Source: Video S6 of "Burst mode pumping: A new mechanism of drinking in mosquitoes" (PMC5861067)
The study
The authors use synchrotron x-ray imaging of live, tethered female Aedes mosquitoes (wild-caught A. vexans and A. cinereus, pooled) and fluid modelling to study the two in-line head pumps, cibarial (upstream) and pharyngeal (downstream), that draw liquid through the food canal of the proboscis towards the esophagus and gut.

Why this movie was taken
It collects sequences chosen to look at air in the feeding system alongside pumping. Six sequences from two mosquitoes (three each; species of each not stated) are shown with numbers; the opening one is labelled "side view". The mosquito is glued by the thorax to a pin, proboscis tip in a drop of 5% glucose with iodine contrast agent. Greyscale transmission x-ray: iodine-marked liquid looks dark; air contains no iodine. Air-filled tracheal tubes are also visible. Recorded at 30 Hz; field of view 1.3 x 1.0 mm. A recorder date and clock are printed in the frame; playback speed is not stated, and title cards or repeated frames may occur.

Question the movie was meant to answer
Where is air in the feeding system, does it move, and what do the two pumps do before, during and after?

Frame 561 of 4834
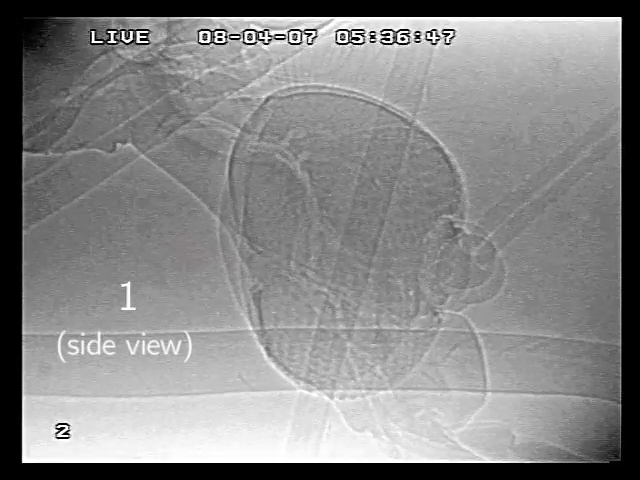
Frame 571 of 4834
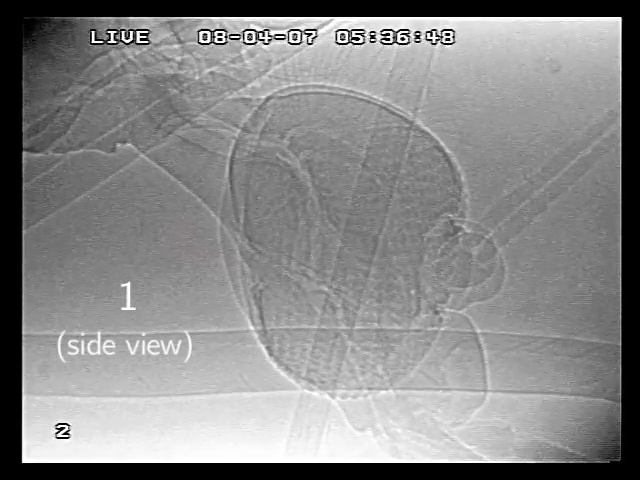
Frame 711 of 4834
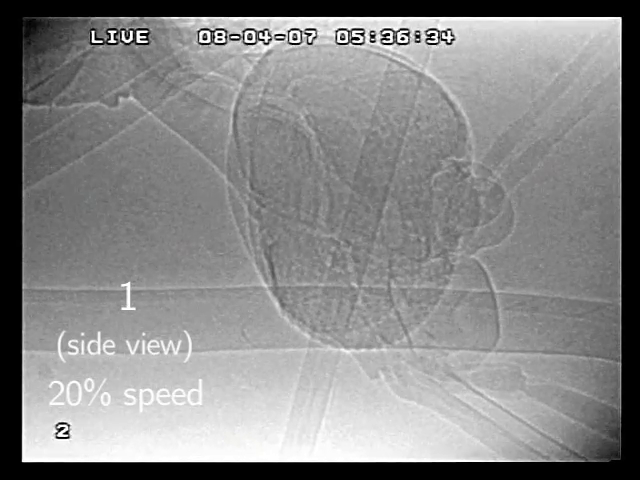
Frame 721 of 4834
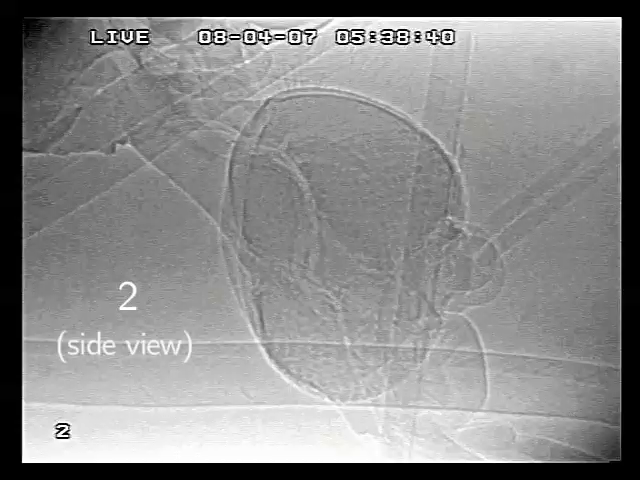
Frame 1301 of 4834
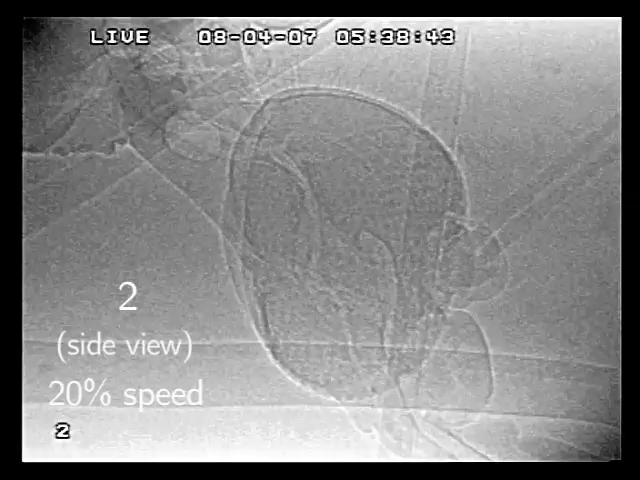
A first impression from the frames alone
A liquid-filled burst may draw air in rather than only clear it. In both sequences the pharynx first swells with marked liquid, and the visible air column then runs up the mouthparts into the cibarium around peak filling or collapse. In sequence 2 air reaches the neck right behind the dark slug, and small portions then take several seconds to clear the rest. The inferred possibility is that strong suction outruns the liquid supply, breaks a meniscus or leaks air at the mouthparts, so the burst causes some of the air. Air already present in the proboscis below the field of view, to which the burst responds, is equally compatible.

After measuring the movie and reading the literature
Mosquito's giant gulp may suck in outside air
In two of six sequences, both from one tethered mosquito, a giant gulp filled with liquid first and air followed; in one of them the air swallowed was more than its feeding tube should hold, so some probably came in from outside, but whether the gulp caused this was not tested.

Whether a burst causes air to enter cannot be tested here: the proboscis tip is never in view. Bursts of apparently the same mosquito brought no visible air in 0 of 2 closely checked cases with a liquid-filled pharynx (S4 #16, #29), so a burst is not sufficient. Nor is the order general.

What is seen is narrower. In two of six sequences, both from one mosquito, the pharyngeal pump swells with marked liquid and air follows. In sequence 2 darkening starts at frame 1117, the visible canal is free of air to 1144, and air lies along mouthparts and cibarium at 1153, at peak filling. In sequence 1 the air stops in the cibarium. Sequences 3, 4 and 5 differ: pharynges fill with air or look bright, and in sequence 5 air is in the canal before the pharynx opens.

The air's origin was tested by volume in sequence 2. By the paper's dimensions the canal holds 0.77 nL. The last air-free frame shows 1.7-4.0 nL of liquid in the pharynx. Some may be reflux: the neck lightens, mostly before the pharynx fills, and could account for at most about 30%. Over 4 s, boluses build a neck bubble of 1.65 nL by threshold or 3.1 nL by ellipse. An older bubble of 0.47 nL may have merged; without it 1.2-2.65 nL remains, still above 0.77, but the lowest value is only about one canal if the canal is 30 um wide. I put outside air entering during or soon after burst onset at about 70% for this sequence. Sequence 1, with bubbles near 1 nL, does not decide.

The cause remains open. A tip already losing its liquid is at least as likely (45%) as the burst itself (35%). Mouthpart shift is no special trigger, since it also occurs in air-free bursts. There is no independent repeat: S4 #27 and #28 are the same recordings.

The paper already reports that in five sequences air transport was preceded by a burst, shows sequence 2 in Figure 5, and reads it as clearance. Its model, in which only a burst's roughly 40 kPa exceeds the 6.2 kPa meniscus barrier, permits the opposite reading too. Only the canal-capacity comparison and that untested reversed reading are additional; I did not find either in the passages read or in two searches.

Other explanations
1. Tip already losing liquid (drop, animal or stage), and the burst draws the last liquid and then air: about 45%. The paper models this case. For: 50 px field shift after the sequence 1 burst (145-154); same-animal bursts without air. Against: in sequence 2 the head moves only 1-1.5 px before air, and air continues with mouthparts nearly back (0-2 px at 829-910). Not excluded.
2. Air pocket already in the proboscis, cleared by the burst: about 15% for sequence 2; open for sequence 1, and the natural reading of 3 and 5.
3. Neck bubble grown from old foregut air: about 5% as the main source; a 0.47 nL bubble may contribute, but boluses are seen arriving from the pharynx.
4. Splice, drift or compression: under 2%; same order in normal-speed and slowed copies.

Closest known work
Nearest: PMC5861067 (source, opened): same events and order, air at the inlet modelled, burst read as clearing or priming. Left as new: the canal-capacity comparison for sequence 2 and the reversed causal reading, which is untested. PMC5529602 (opened, keyword passages): pump-proboscis theory in Lepidoptera and capillary filling; nothing on suction drawing in air in those passages. PMC11135714 (opened, keyword passages): Manduca intake rate independent of tip depth; nothing on air in those passages. PMC4221773: abstract opening only; butterfly tip pins the air-liquid interface. Only two searches.

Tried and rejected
Against the reading: 0 of 2 same-mosquito bursts followed by air; sequence 5 shows proximal air at about 3305 before pharyngeal opening at about 3332-3350; sequence 4's pharynx expands bright, not dark; sequence 3's pharynx fills with air (2485-2494), proximal air is clear at 2467, after opening begins at about 2440, and a small bright spot sits in the canal from about 2368. Mouthpart shift as trigger rejected: similar shifts in #16 and #29. Failed measurements: caption-based segmentation of S4, cibarium box, registration for #17, foregut box, sequence 1 normal-speed differences.

